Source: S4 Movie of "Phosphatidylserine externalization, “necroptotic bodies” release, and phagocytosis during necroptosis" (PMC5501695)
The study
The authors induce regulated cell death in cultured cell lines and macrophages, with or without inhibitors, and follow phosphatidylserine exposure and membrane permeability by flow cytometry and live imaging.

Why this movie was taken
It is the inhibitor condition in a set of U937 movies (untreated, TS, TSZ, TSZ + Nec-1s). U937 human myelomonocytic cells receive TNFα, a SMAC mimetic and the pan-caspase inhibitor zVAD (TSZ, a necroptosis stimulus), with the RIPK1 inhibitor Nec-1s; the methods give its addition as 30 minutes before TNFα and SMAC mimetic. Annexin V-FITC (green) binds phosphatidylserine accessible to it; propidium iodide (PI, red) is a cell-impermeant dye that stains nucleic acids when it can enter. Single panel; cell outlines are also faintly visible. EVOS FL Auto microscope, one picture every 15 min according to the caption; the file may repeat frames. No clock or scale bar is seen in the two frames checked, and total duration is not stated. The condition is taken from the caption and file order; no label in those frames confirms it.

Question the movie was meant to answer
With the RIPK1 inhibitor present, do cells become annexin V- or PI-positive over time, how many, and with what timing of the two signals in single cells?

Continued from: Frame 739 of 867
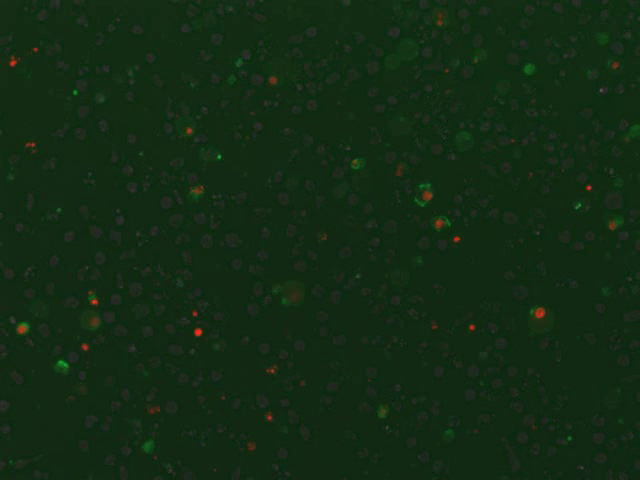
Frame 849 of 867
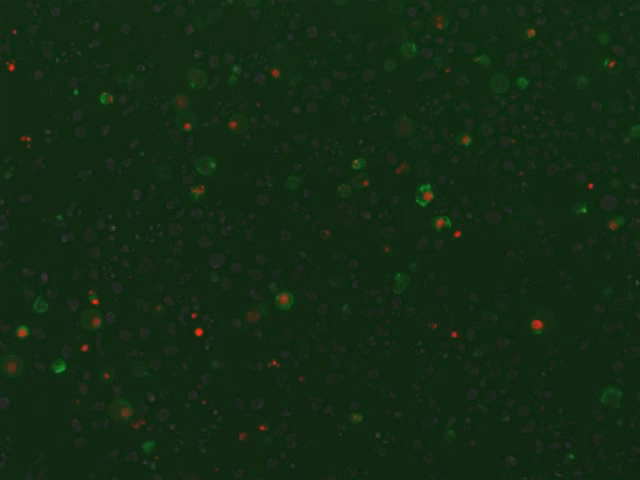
U937 cells keep dying one by one, faster than in the first half of the movie, although many round cells still exclude both probes. The order of the two signals now clearly varies. One broad annexin V haze gained weak PI that condensed into an off-centre core; another annexin V disc, visible for over two hours, gained weak PI while still broad and contracted only over the next pictures. At least two other cells became PI-positive first, with annexin V detectable only later, so loss of the barrier need not wait for detectable exposure.

The large, weakly PI-positive cell near the centre shows the later phase: its PI signal strengthened and concentrated, then its broad halo shrank to a tight annexin V rim. The ballooned body has probably collapsed around the nucleus, though settling into focus would help. Another annexin V disc also contracted and became angular, yet still lacks PI, so shrinkage need not follow detectable dye entry.

Probe-negative fragments continue to accumulate between the cells. The long-standing bright annexin V-positive cells still exclude PI. Unsynchronized swelling and fragmentation together suggest partial or waning protection, but these probes cannot separate escaping necroptosis from RIPK1-independent death or apoptosis.

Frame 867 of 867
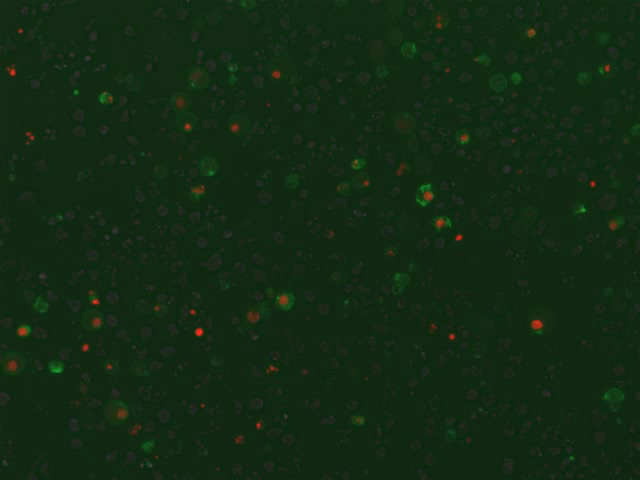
The dying U937 cells are mostly moving through later steps that began earlier. One permeabilized cell resolves from diffuse PI into a stronger, mottled core, so dye is probably still binding nucleic acid in an uneven or shrinking nucleus, although sharper focus would help. Another swollen body keeps its broad annexin V halo while its off-centre PI core becomes clearer, so a ballooned membrane can persist after the barrier fails.

A very faint, broad haze with weak PI appears among unlabelled cells near the upper margin. This may be a new swollen death, but it is too dim to count. Several annexin V discs, and the long-standing bright cells, still lack a clear PI core. Many bodies that exclude both probes are small fragments, not whole cells, so probe-negative area overstates survival.

Overall, probe-positive deaths were rare at first and more frequent later. Annexin V preceded PI in most cells I could follow, by one picture to hours, but in a few PI came first. The TSZ movie without Nec-1s ends with most cells PI-positive, while the untreated one shows roughly as many PI-positive bodies as here. That fits strong RIPK1-dependent protection from lytic death, with apoptosis-like fragmentation left over.

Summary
U937 cells keep phosphatidylserine on the inner leaflet and PI outside. From other work, TSZ lets RIPK1 activate RIPK3 and MLKL, which breaches the membrane, and Nec-1s blocks RIPK1's kinase activity at the top of this route. A new picture comes about every five frames, so at the caption's 15 minutes the movie spans roughly 43 hours.

At frame 1 nearly all of several hundred cells were negative for both probes, alongside a few annexin V-positive cells and PI-positive remains. One clear death occurred between frames 67 and 141, with little more by these probes through frame 431. A second cell exposed phosphatidylserine from about frame 485 (24 hours) and was permeabilized by frame 619. Deaths then became more frequent, several passing through a broad annexin V haze, diffuse PI and a PI-stained core. By frame 867 roughly twenty or more cell-sized bodies carried both signals and about a dozen or more carried annexin V alone.

A second process runs beside this. From about frame 290, and commonly after frame 371, unlabelled cells break into clusters of small bodies with little or no signal from either probe. Many bodies that exclude both probes at the end are such fragments, although many round cells remain.

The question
Largely answered for timing, partly for numbers. Cells do become annexin V- and PI-positive with Nec-1s, but they are a minority, unsynchronized and mostly late: compare frames 1, 141 and 207 with 619 and 867. Counting PI-positive bodies, debris included, in the same way across movies gives 7 rising to 54 here, 17 to 56 untreated, 15 to 114 with TS, and 14 to 308 with TSZ. TSZ annexin V exposure is already spreading by frame 321 (about 16 hours). Nec-1s therefore holds PI-positive death near the untreated level, with the limits of one field per condition and unequal density and focus.

In most cells I could follow, annexin V was detectable before PI: by about one picture (frames 67 to 73), one to two hours (about 485 to 519), and nearly two hours (629 to 665). In a few, PI was detectable first (frames 519 to 535, and 769 onward), so the order is not universal. Weak or defocused annexin V could hide some early exposure.

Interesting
1. Cells fragment without annexin V or PI signal. Similar clusters appear earlier with TS, where caspases are free, and are much less evident with TSZ or untreated. Apoptotic monocytes disassemble in this way (PMC4490561), so blocking RIPK1 may leave room for slow apoptosis as zVAD becomes limiting. Confidence is high for fragmentation, low for cause. Test: renew zVAD, stain cleaved caspase-3, and count intact cells in transmitted light.

2. Some cells expose phosphatidylserine for very long without admitting PI. The brightest did so from frame 1 to 867, and one that became positive in place near frame 585 still excluded PI about 14 hours later. The membrane may be repaired, as ESCRT-III can do in necroptosis (PMC9622947), or death may have stalled. Confidence is high for persistence, low for cause. Test: track single cells with a viability dye, and deplete ESCRT-III.

3. Swollen bodies later contract to a tight annexin V rim around the PI core (frames 629 to 849), and probe-positive death accelerates late. Ballooned membranes may collapse after the barrier fails, though settling into focus could mimic it. Nec-1s may lose activity, or RIPK1-independent death or culture stress may contribute. Confidence is moderate for both observations, low for cause. Test: confocal stacks with a released cytosolic protein, and replenish Nec-1s, add a RIPK3 inhibitor or delete MLKL.

